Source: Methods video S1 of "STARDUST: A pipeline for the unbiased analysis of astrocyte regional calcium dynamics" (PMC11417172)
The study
The authors present an image analysis workflow for fluorescence calcium recordings of astrocytes. It maps regions of activity and extracts fluorescence traces from each. The example data are two-photon recordings of acute hippocampal slices from adult mice.

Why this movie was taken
It is a reference recording for the first step, in which users play the raw image stack and check its quality and drift before analysis. In the paper's preparations, astrocytes express the membrane-targeted calcium sensor lck-GCaMP6f from an injected virus (AAV5-gfaABC1D); brighter means higher calcium. The movie is a single greyscale panel, taken to be the GCaMP channel. The legend gives a Bruker two-photon microscope, 25X objective, 1.6X zoom, 40 µm depth and 1 Hz recording. No drug is mentioned for this movie, and its exact hippocampal region is not stated. The file has 60 frames; no clock is printed, and whether every recorded frame is included is not stated. Scale bar 50 µm.

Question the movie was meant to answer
Where and when does the fluorescence change across the field, how do any changes compare with the background, and does the field stay in place?

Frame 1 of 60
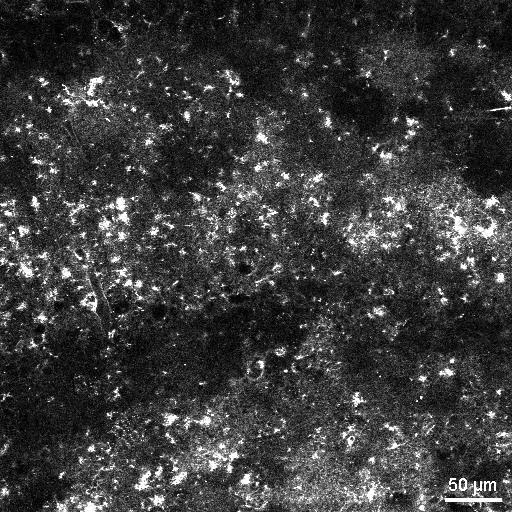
Astrocytes in this adult hippocampal slice fill the neuropil with thousands of fine processes, which in other work contact synapses and wrap blood vessels. Their calcium rises when it is released from internal stores or enters across the plasma membrane, often in a small part of one cell. Lck-GCaMP6f sits at the membrane, so it favours these thin processes over the cell body. With no drug mentioned, the recording presumably probes spontaneous activity: which microdomains rise, when, and whether neighbours rise together.

At this moment the sensor is unevenly bright. Hazy patches tens of micrometres across are probably the spongy territories of expressing astrocytes, their finest branches too thin to resolve. Within and between them lie many compact bright spots, mostly a few to about 10 µm wide, and a branched bright cluster at the top of the close-up. These could be calcium microdomains, or simply membrane-rich, strongly expressing sites; one frame cannot separate the two. Paired lines about a capillary's width apart probably mark endfeet along a vessel, and small rings may be endfeet in cross-section or outlined cell bodies. Dark round gaps are probably unlabelled cell bodies, while broader dark areas may have low expression or low calcium. Spots that later brighten and fade in place would reveal activity.

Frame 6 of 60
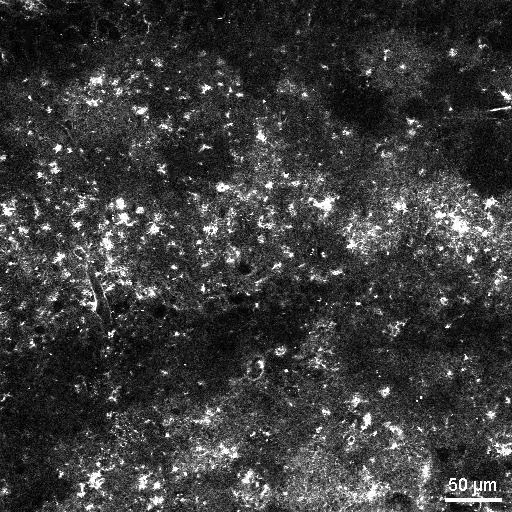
Astrocytes are firing brief, local calcium signals across the slice, and these frames begin to settle the earlier ambiguity: many of the bright spots are active microdomains rather than fixed membrane-rich sites. The branched cluster in the upper left shrinks to compact spots, while another site appears a few tens of micrometres away and is bright by frame 5. Beside the vessel on the left, a spot swells by frame 2, holds for several frames, then is largely gone by frame 6. At the stated 1 Hz, that is a signal of a few seconds.

Neighbouring sites rise and fall out of step, with no wave crossing a territory, so each probably has its own trigger: calcium entry through the membrane, or release from nearby stores or mitochondria. Other spots persist throughout and may be prolonged signals or strong expression. The hazy territories barely change, suggesting they mostly report sensor density and resting calcium. Vessel walls and rings stay in register, which argues against drift or refocusing.

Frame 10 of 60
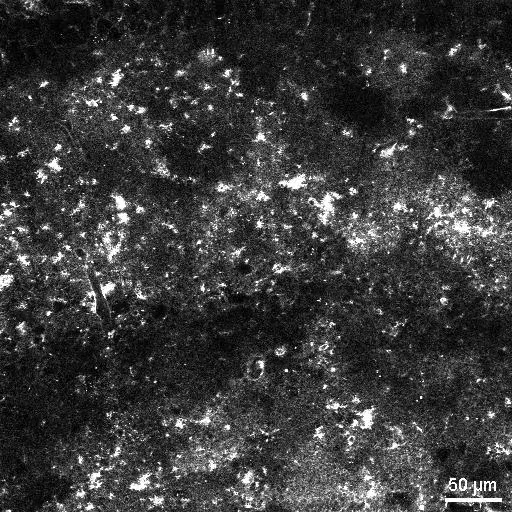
The astrocytes keep turning over their local calcium signals, and some now recruit a wider stretch of process before fading. One site in the left-hand neuropil enlarges over frames 7 to 8 to about 15 µm, then dims by frame 10 without moving on; a neighbouring site to its lower right, bright in frame 6, has faded by then. Near the centre, a patch flares from frame 8 into a signal about 20 µm long. Such growth in place probably reflects calcium-triggered release or diffusion into adjoining branchlets, but independent signals in overlapping processes could look similar.

The vessel on the left suggests compartments within its astrocyte sheath. The ring around its upper end loses signal after frame 6, while a spot against its wall brightens by frame 10, so separate endfeet, or parts of one, probably regulate calcium independently. The dark lumen stays in place. A pair of spots above the vessel remains bright throughout, fitting either long-lasting signals or a high baseline.

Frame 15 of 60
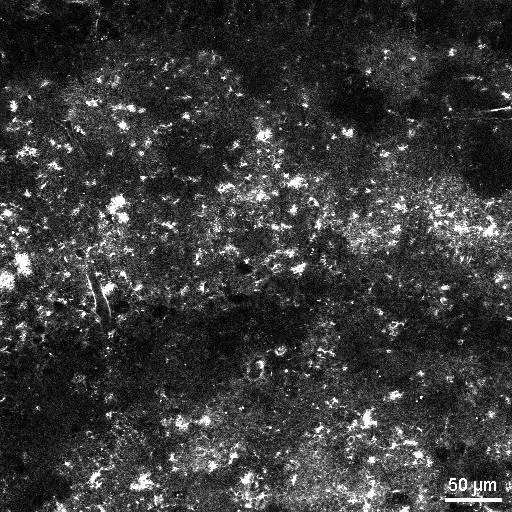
The astrocytes continue swapping which microdomains are active, and the left-hand vessel's sheath now takes part. The spot against its wall keeps growing, peaks around frame 12, when it reaches over the vessel's face, and stays bright through frame 15. The wall just below the spot then lights downward, covering about 20 µm in two to three seconds, so that by frame 14 both walls are near-continuous lines some 50 µm long. This order favours calcium spreading from the spot along the endfoot membrane. The opposite wall had already begun to brighten, so it may have its own trigger. The lumen does not visibly change width.

The central flare holds through frame 13 and then declines slowly, still above half its peak at frame 15 after about eight seconds, while its lower-right neighbour fades sooner. A site up and left of it swells from frame 12 and stays bright. Below, thin branching strands light up in frames 13 to 14, then narrow to a compact spot, suggesting a signal that recruited several branchlets before most recovered.

The upper spot of the pair above the vessel keeps enlarging, so a fixed high baseline cannot fully explain it.

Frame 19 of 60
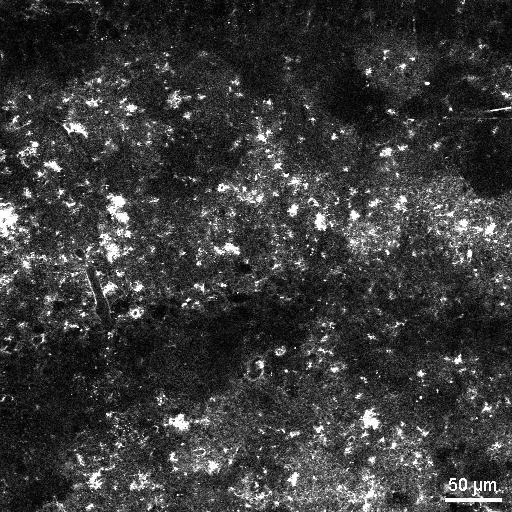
The astrocytes around the vessels switch calcium off and on in separate compartments. The two walls of the left-hand vessel do not recover together: the wall below the bright spot dims from frame 15 and is faint by frame 18, a signal of about four to five seconds, whereas the opposite wall stays bright through frame 17 and is only dimming by frame 19. The spot itself remains bright throughout. Pumps probably clear calcium from each stretch of endfoot at its own pace, or fresh entry sustains one side for longer. The lumen shows no clear width change, although a slice vessel without blood pressure or tone may have little capacity to respond.

Nearby, a small ring around a dark core lights up from frame 17, perhaps a process wrapping a capillary or another cell. Farther up, a spot beside a second, fainter pair of vessel-like lines grows in frame 18 and becomes a crescent about 20 µm long by frame 19, suggesting spread along a perivascular process.

In the neuropil, two large sites at the left fade while another flares about 50 µm away from frame 17, with no front crossing between them. Below the persistent pair, activity builds over several seconds, probably recruiting adjoining branchlets.

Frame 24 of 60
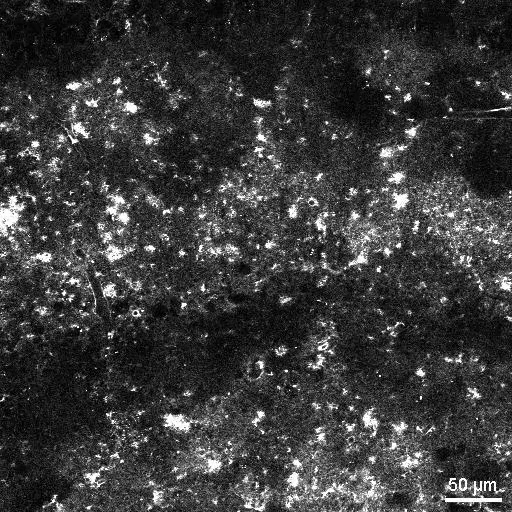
The astrocytes are still firing local signals; some neighbouring sites light in sequence, but no travelling front is clear. On the right, a site beside the dark area, which also flared briefly around frames 10 to 12, brightens sharply in frame 20, peaks by frame 22 and shrinks by frame 24. Two sites about 25 µm from it strengthen over the same seconds, yet the tissue between stays dark, so a shared input or coincidence is as likely as spread. At the edge of the central dark band, one site lights in frame 21 and a thin curved strand joins up beside it over frames 23 to 24. The strand appears after the site at its end and in no steady direction: calcium may be recruiting one branch piecemeal, or staggered signals may overlap.

Along the upper-left vessel, the crescent breaks up, fine wall lines sharpen by frame 23, and a spot appears on the wall just below it in frame 24, suggesting activity shifting along the endfeet.

Isolated transients continue: a site right of the persistent pair appears in frame 20 and is nearly gone by frame 24, while the activity below the pair peaks and shrinks. In the lower neuropil, one site swells into a patch about 25 µm long by frame 22.

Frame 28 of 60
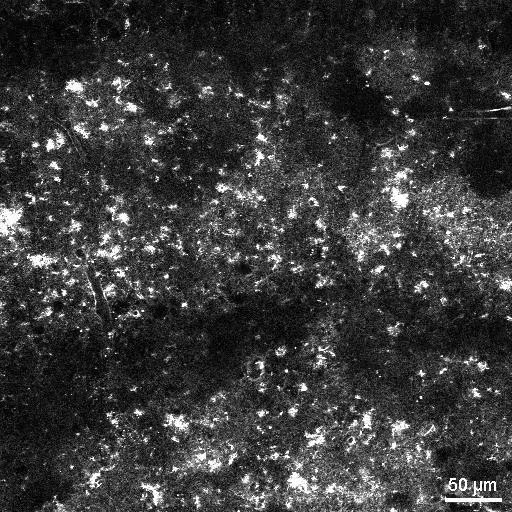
The astrocytes let the lit strand along the central dark band fade while activity around the upper-left vessel shifts again. In frames 25 to 26 a patch brightens near the strand's other end, about 50 µm from the site that lit first, while the thin part between disappears; both ends are clearly dimmer by frame 28. Release passing along one process would fit the order of the two ends, but the middle did not light in sequence, so two separate signals fit as well. On the right, the two spots below the earlier flare enlarge and nearly merge by frame 27.

On the upper-left vessel, the bright wall spot thins from frame 25 into two long, faint lines by frame 27. Just beside it, a site appears in frame 26 and becomes a bright pair by frame 28. Calcium may have moved from endfoot into adjoining branches, but a separate trigger would look similar.

Other microdomains remain independent: the upper spot of the cluster above the left-hand vessel fades while its lower spot stays bright, and a site farther left widens to over 20 µm. Vessels and dark gaps stay in register, so these are not drift.

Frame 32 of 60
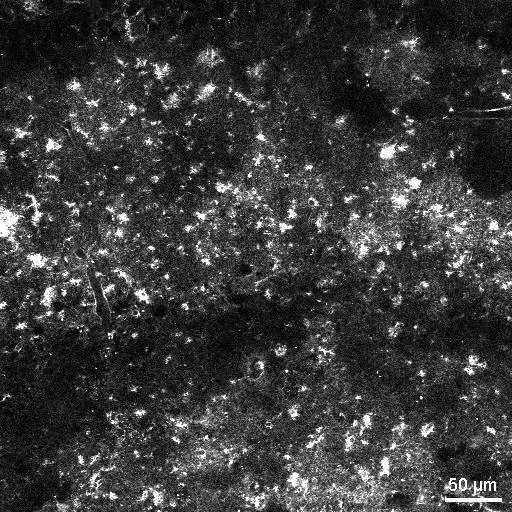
The astrocytes now show a looser, more regional pattern: several microdomains in the upper neuropil brighten within a couple of seconds of one another. From frame 30, neighbouring patches there strengthen, and by frame 32 at least four, each roughly 10 to 20 µm wide, are bright over about 100 µm. No front links them, so a shared input such as released transmitter is possible, but coincidence among independent sites cannot be excluded.

At the far left, a small spot present through frame 30 becomes a hook in frame 31 and a strand nearly 30 µm long by frame 32, lengthening alongside the large persistent site rather than into it. Calcium release is probably recruiting successive stretches of one process. A similar strand assembles right of the left-hand vessel, ending in a bright spot.

Turnover continues elsewhere. The pair beside the upper-left vessel contracts to one compact site, the activity near the top of the left-hand vessel fades, and on the right a site flares from frame 29 and stays bright as the large one below it shrinks.

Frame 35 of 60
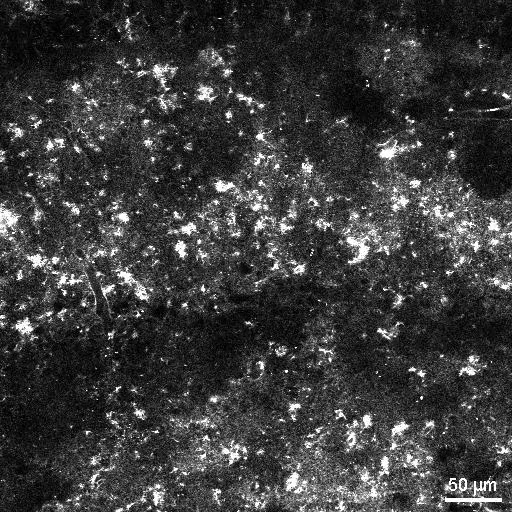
The astrocytes do not turn the upper-neuropil brightening into a coordinated event. One patch there extends thin branches, its lower neighbour dims, another stays bright, and a small site to the left shrinks. This lack of shared decay weakens the common-input idea, although inputs could still differ in strength or duration.

Elsewhere, signals build over about three seconds. Between the left-hand vessel and the centre, one site grows from frame 33; a second, about 20 µm away, starts faint and is large by frame 34. Calcium may have spread between them through fine branches, but no lit bridge shows it. On the right, a small spot in a hazy territory swells and becomes a crescent about 20 µm long by frame 35, while the bright site above sends out short branches, probably recruiting attached branchlets.

The far-left strand breaks into fragments in frame 34 and largely fades by frame 35, lasting about four seconds, while the large persistent site beside it shrinks slowly, so the two follow separate courses. The strand beside the left-hand vessel persists and thickens.

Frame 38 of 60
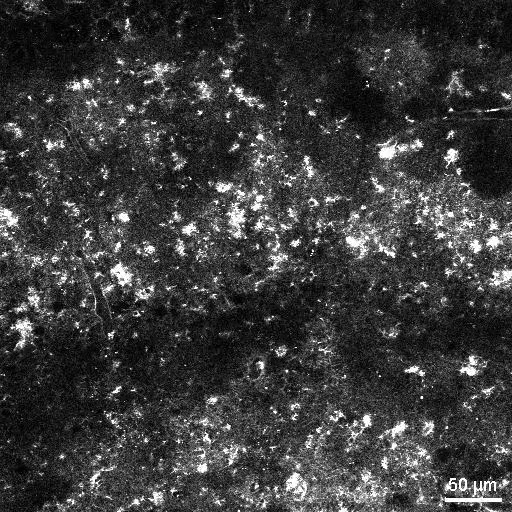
The astrocytes are reshaping signals within individual branches, some contracting to one end as others recruit more process. Beside the left-hand vessel, the strand's lower end fades while its upper end swells into a compact patch over 20 µm wide by frame 38. Calcium release or entry probably outlasted the rest there, though a fresh event at that end would look the same. On the right, the crescent breaks up, leaving a bright spot at its upper end and a smaller one beside it, while the site above extends into a row of bright segments about 30 µm long.

Near the centre, a patch builds from faint to bright over frames 36 to 38, while one of the two sites that rose to its left is already fading. They did not recover together, so separate local control looks likely. A branched site above the right-hand vessel-like lines appears by frame 37.

The upper-left vessel's walls reappear as faint paired lines by frame 38, suggesting a modest renewed rise along its endfeet.

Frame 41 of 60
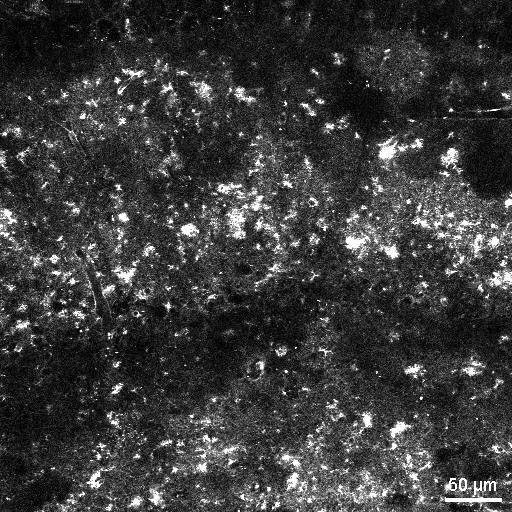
The astrocytes are switching on a single stretch of perivascular membrane while several large neuropil signals decay. On the upper-left vessel, the faint paired lines become a bright, ladder-like segment about 15 to 20 µm long by frame 40 and stay lit through frame 41. The modest renewed rise has therefore strengthened locally, probably through release or entry confined to part of an endfoot, as the lines beyond it stay faint.

Beside the left-hand vessel, the swollen patch shrinks from frame 39 into a forked remnant, and the large patch at the far left below it breaks into small spots. The branched site above the right-hand vessel-like lines is gone by frame 41.

New activity replaces them. In the upper neuropil, a hooked process over 20 µm long lights within about a second at frame 41, too fast at this rate to tell its direction. On the right, scattered segments condense into a compact bright site beside a persistent one, which itself barely changes. Neighbours still follow separate time courses.

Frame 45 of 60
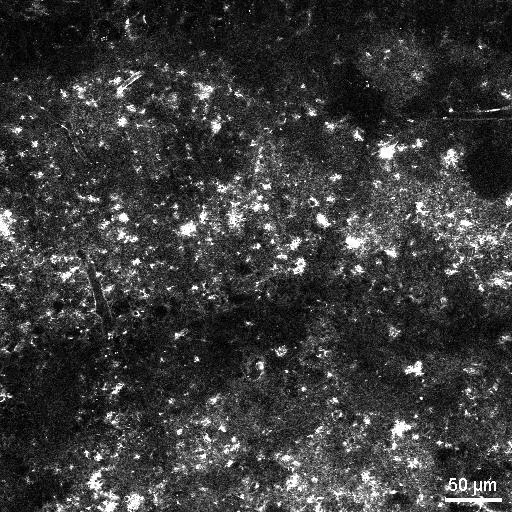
The astrocytes sustain calcium along another stretch of perivascular membrane while neuropil microdomains keep turning over. From frame 42 the "hooked process" in the upper neuropil resolves into two parallel lines about 25 µm long, a few micrometres apart, with a bright spot at one end. It now looks more like endfeet around a capillary segment than a single process. It stays lit through frame 45, while the ladder-like segment on the upper-left vessel fades to thin lines, so these sheaths probably regulate calcium separately.

Below and right of it, a spot appears in frame 42, grows into a site over 10 µm long in frame 43, then shrinks slightly. The bright patch farther right fades over frames 43 to 45, as does the forked remnant beside the left-hand vessel.

Right of centre, compact sites about 45 µm apart become bright by frame 45, one condensing from a small strand. No lit path joins them, so a shared input or coincidence is likelier than a spreading wave.

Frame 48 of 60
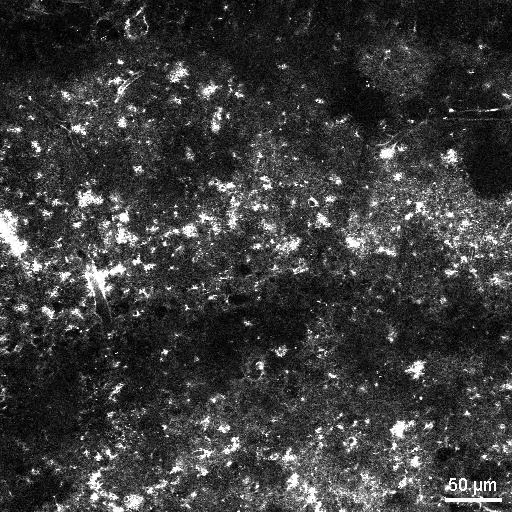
The astrocytes now produce the strongest perivascular signal so far. In frame 47 the left-hand vessel's walls are still at rest, but a compact spot lights in the neuropil some 10 to 15 µm from them; in frame 48 about 35 µm of sheath becomes intensely bright within one second, joined to that spot by an arm reaching about 20 µm from the wall. The neuropil process therefore signalled first, and calcium release may have spread from it into the endfoot, where regeneration would explain the fast rise; a separate trigger in each cannot be excluded. The signal also covers the vessel's face and hides part of the lumen, so any width change there is unreadable.

At the far left, the persistent site lengthens toward this vessel, from about 30 µm in frame 45 to a band about 45 µm long by frames 47 to 48, fitting spread through adjoining branches. Spots brighten between band and vessel, and a patch above the vessel swells from frame 46. These sites may share an input or belong to connected astrocytes, though no continuous front links them.

Near the slice region's upper edge, two short arcs fill into a nearly closed ring about 20 µm across, probably processes or endfeet enclosing a cell body or vessel.

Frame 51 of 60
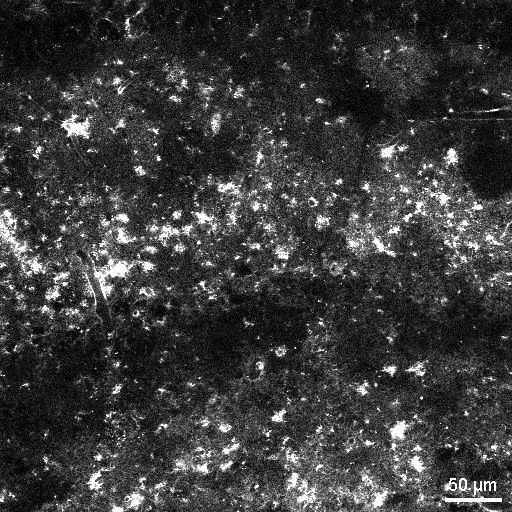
The astrocytes bring the strong endfoot signal at the left-hand vessel down while its attached neuropil stays active. The sheath peaks around frame 49, begins to thin in frame 50 and is mostly two separate walls by frame 51, probably as pumps and store reuptake clear calcium from the endfeet. The side arm does not recover with them: it condenses into a bright patch about 20 µm wide, so endfoot and process probably control calcium separately. The lumen is readable again; its lower stretch, beyond the flare, shows no width change.

The upper-left vessel now takes its turn. A spot on its wall enlarges in frame 49 and becomes a branched patch about 25 µm wide, still bright in frame 51, probably an endfoot recruiting adjoining branchlets.

The far-left band reaches about 60 µm by frame 49, and its vessel-side end is still brightening in frames 50 to 51 as the older part dims. The peak moves along it at several micrometres per second, the clearest sign so far of a signal travelling through connected branches. It stops short of the vessel. The patch above the left-hand vessel nearly disappears, while sites to its right stay bright or strengthen. The ring near the upper edge also breaks open, leaving mainly one side lit.

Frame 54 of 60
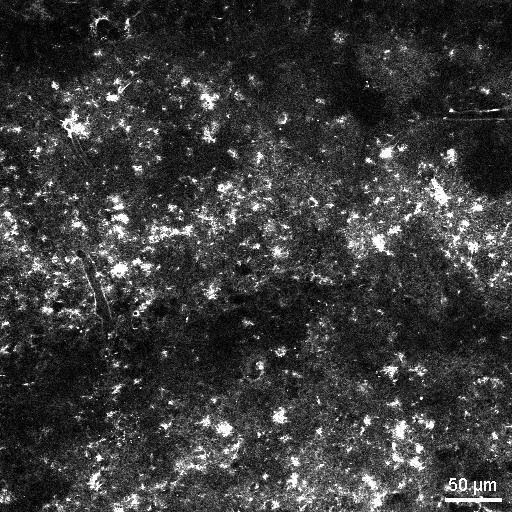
The astrocytes finish clearing calcium from the left-hand vessel's sheath, while the neighbouring process still holds its signal. The endfoot walls dim to thin outlines by frame 54, about six seconds after the flare, yet the patch beside them stays bright and only tightens slightly. This strengthens the case for separate control of endfoot and process. The lumen shows no obvious width change since frame 51. The far-left band is reduced to fragments.

On the upper-left vessel, the branched patch partly recovers, leaving a small ring with short arms joined to the paired wall lines. This was probably an endfoot wrapping a vessel branch or bend. Near the upper edge, one side of the broken ring stays lit, and from frame 52 a separate bright arc appears around the neighbouring dark round body, probably a second unlabelled cell wrapped by its own astrocyte process. Adjacent wrappings can therefore signal at different times.

Elsewhere, an elongated site about 20 µm long flares below the right-hand dark area by frame 52 and persists. Segments right of the left-hand vessel merge by frame 54 into a row over 30 µm long, suggesting recruitment of adjoining branchlets or overlapping independent signals.

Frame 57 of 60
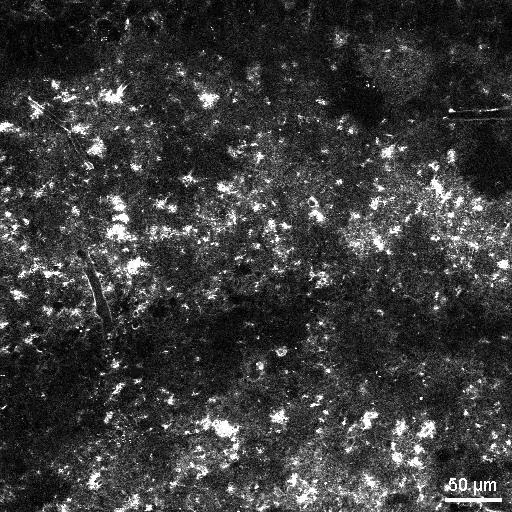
The astrocytes along the upper-left vessel light new sites on both sides of the branched patch as it shrinks over frames 55 to 57. A spot appears further down the vessel in frame 55 and swells to nearly 20 µm wide, a second site brightens near the vessel's upper end by frame 56, and a small hooked one appears below the first by frame 57. These lie some 25 to 40 µm from the patch. Regenerative release passing outward along endfeet or linked astrocytes would fit, but only faint wall lines join the sites, so separately timed signals remain possible.

Beside the left-hand vessel, the patch that outlasted the sheath signal fades over frames 55 to 57, while a neighbour about 15 µm away, farther from the vessel, grows and stays bright. Activity has now gone from process to endfoot and then outward into the neuropil, either by spread or by separate triggers. The column of sites above it strengthens and nearly merges, whereas the row to its right dims. The arc around the cell near the upper edge breaks into faint fragments, supporting transient calcium rather than fixed sensor brightness there, while a short segment beside the next cell stays lit.

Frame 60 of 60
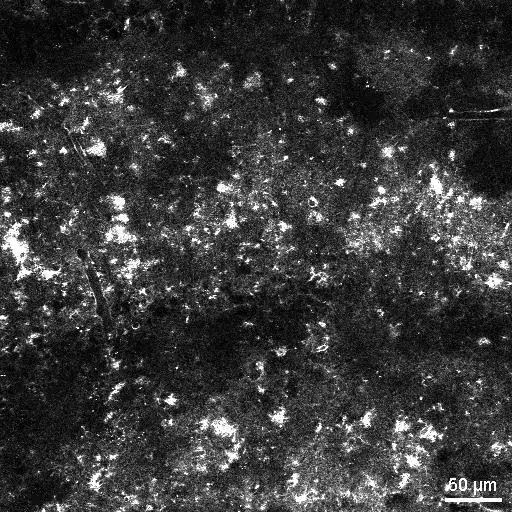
The astrocytes end the recording by recruiting a large patch of neuropil at the far left. Scattered spots strengthen there in frame 58, swell into clusters in frame 59, and join by frame 60 into a tract about 50 µm long that meets an already lit process running toward the left-hand vessel. The tract occupies much of the strip where the far-left band had faded by about frame 54, so the same branches have probably fired again within ten to fifteen seconds. This time several sites fill in together and no single origin is clear.

On the upper-left vessel, the earlier patch fades by frame 59 but relights as a small fork in frame 60, while one wall spot stays bright, the hooked site below it fades and the paired walls sharpen. Such unequal courses fit separately timed endfoot signals better than one signal passing outward.

Beside the left-hand vessel, the late-growing patch breaks up while the column above persists. Vessel outlines remain in register throughout, so the changing microdomains reflect local calcium activity rather than gross drift.

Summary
The astrocytes mostly run calcium as many small, local signals. With lck-GCaMP6f at the membrane, branchlets and probable endfeet brighten over sites typically 5 to 10 µm across, with a minority growing to 20 to 60 µm, and usually dim within about 5 to 10 seconds; times assume one frame per second. In other work, such rises come from store release, mitochondria or membrane entry (PMC8216559), and pumps end them; this movie cannot separate these sources.

Between about 8 and 14 s, a spot against the left-hand vessel grew and the wall below it then lit downward; the two walls recovered separately by about 18 to 20 s. Several upper-neuropil sites rose around 30 to 32 s but decayed separately. At 47 s a neuropil spot beside the left-hand vessel lit, and one second later some 35 µm of sheath flared, clearing by about 54 s. Over 45 to 52 s a band at the far left extended by several micrometres per second to about 60 µm. The upper-left vessel's sheath was active at other times. The recording ended with much of the far-left strip lighting again. No wave crossed the field.

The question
The movie answers this largely. Changes are scattered through the neuropil and along vessels in every interval, with prominent examples at frames 8 to 20, 45 to 54 and 58 to 60. At a fixed threshold about 7% of the field is raised at any moment, against under 1% in the paper's low-expression example, although display scaling may differ between the two. Active sites often rise two- to fourfold in displayed brightness, while the hazy territories drift slowly by about 10 to 20%; about 1% of pixels are clipped, so peak amplitudes are underestimated. Some sites stay bright so long that resting signal and activity cannot be separated. The field stays in place: in-plane shift is under 1 µm and overall brightness falls by less than 4%. Slight axial shifts are not excluded.

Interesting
1. At 47 to 57 s, a spot some 10 to 15 µm from the left-hand vessel lit first, the endfoot flared a second later and recovered by about 54 s, and the neuropil patch faded only at 55 to 57 s. Endfoot and process may be coupled at onset yet clear calcium separately. Spontaneous endfoot signals are known in slices with this sensor (PMC10066375). Confidence is moderate, since the two may belong to different cells. Sparse labelling with faster imaging would test it.

2. Certain sites fire repeatedly. The one beside the right-hand dark area flared at about 10 to 12 s, again at 20 to 23 s, then stayed raised from 29 s. Such sites may be hot spots rich in stores, mitochondria or synaptic input. Others, such as the lower spot of the pair above the left-hand vessel, never dim and may simply express strongly. I am sure of the recurrence, unsure why. A calcium-insensitive membrane marker, longer recordings and IP3R2-deficient or calcium-free conditions would help.

3. The far-left band is the best case of a travelling signal: its leading end brightened as its older part dimmed, and it stopped short of the vessel. Regenerative release may fail at certain points. Confidence is moderate, because staggered independent events look alike, and sequences elsewhere, such as those at 20 to 26 s, showed no steady direction. Faster volumetric imaging and local calcium uncaging would test it.

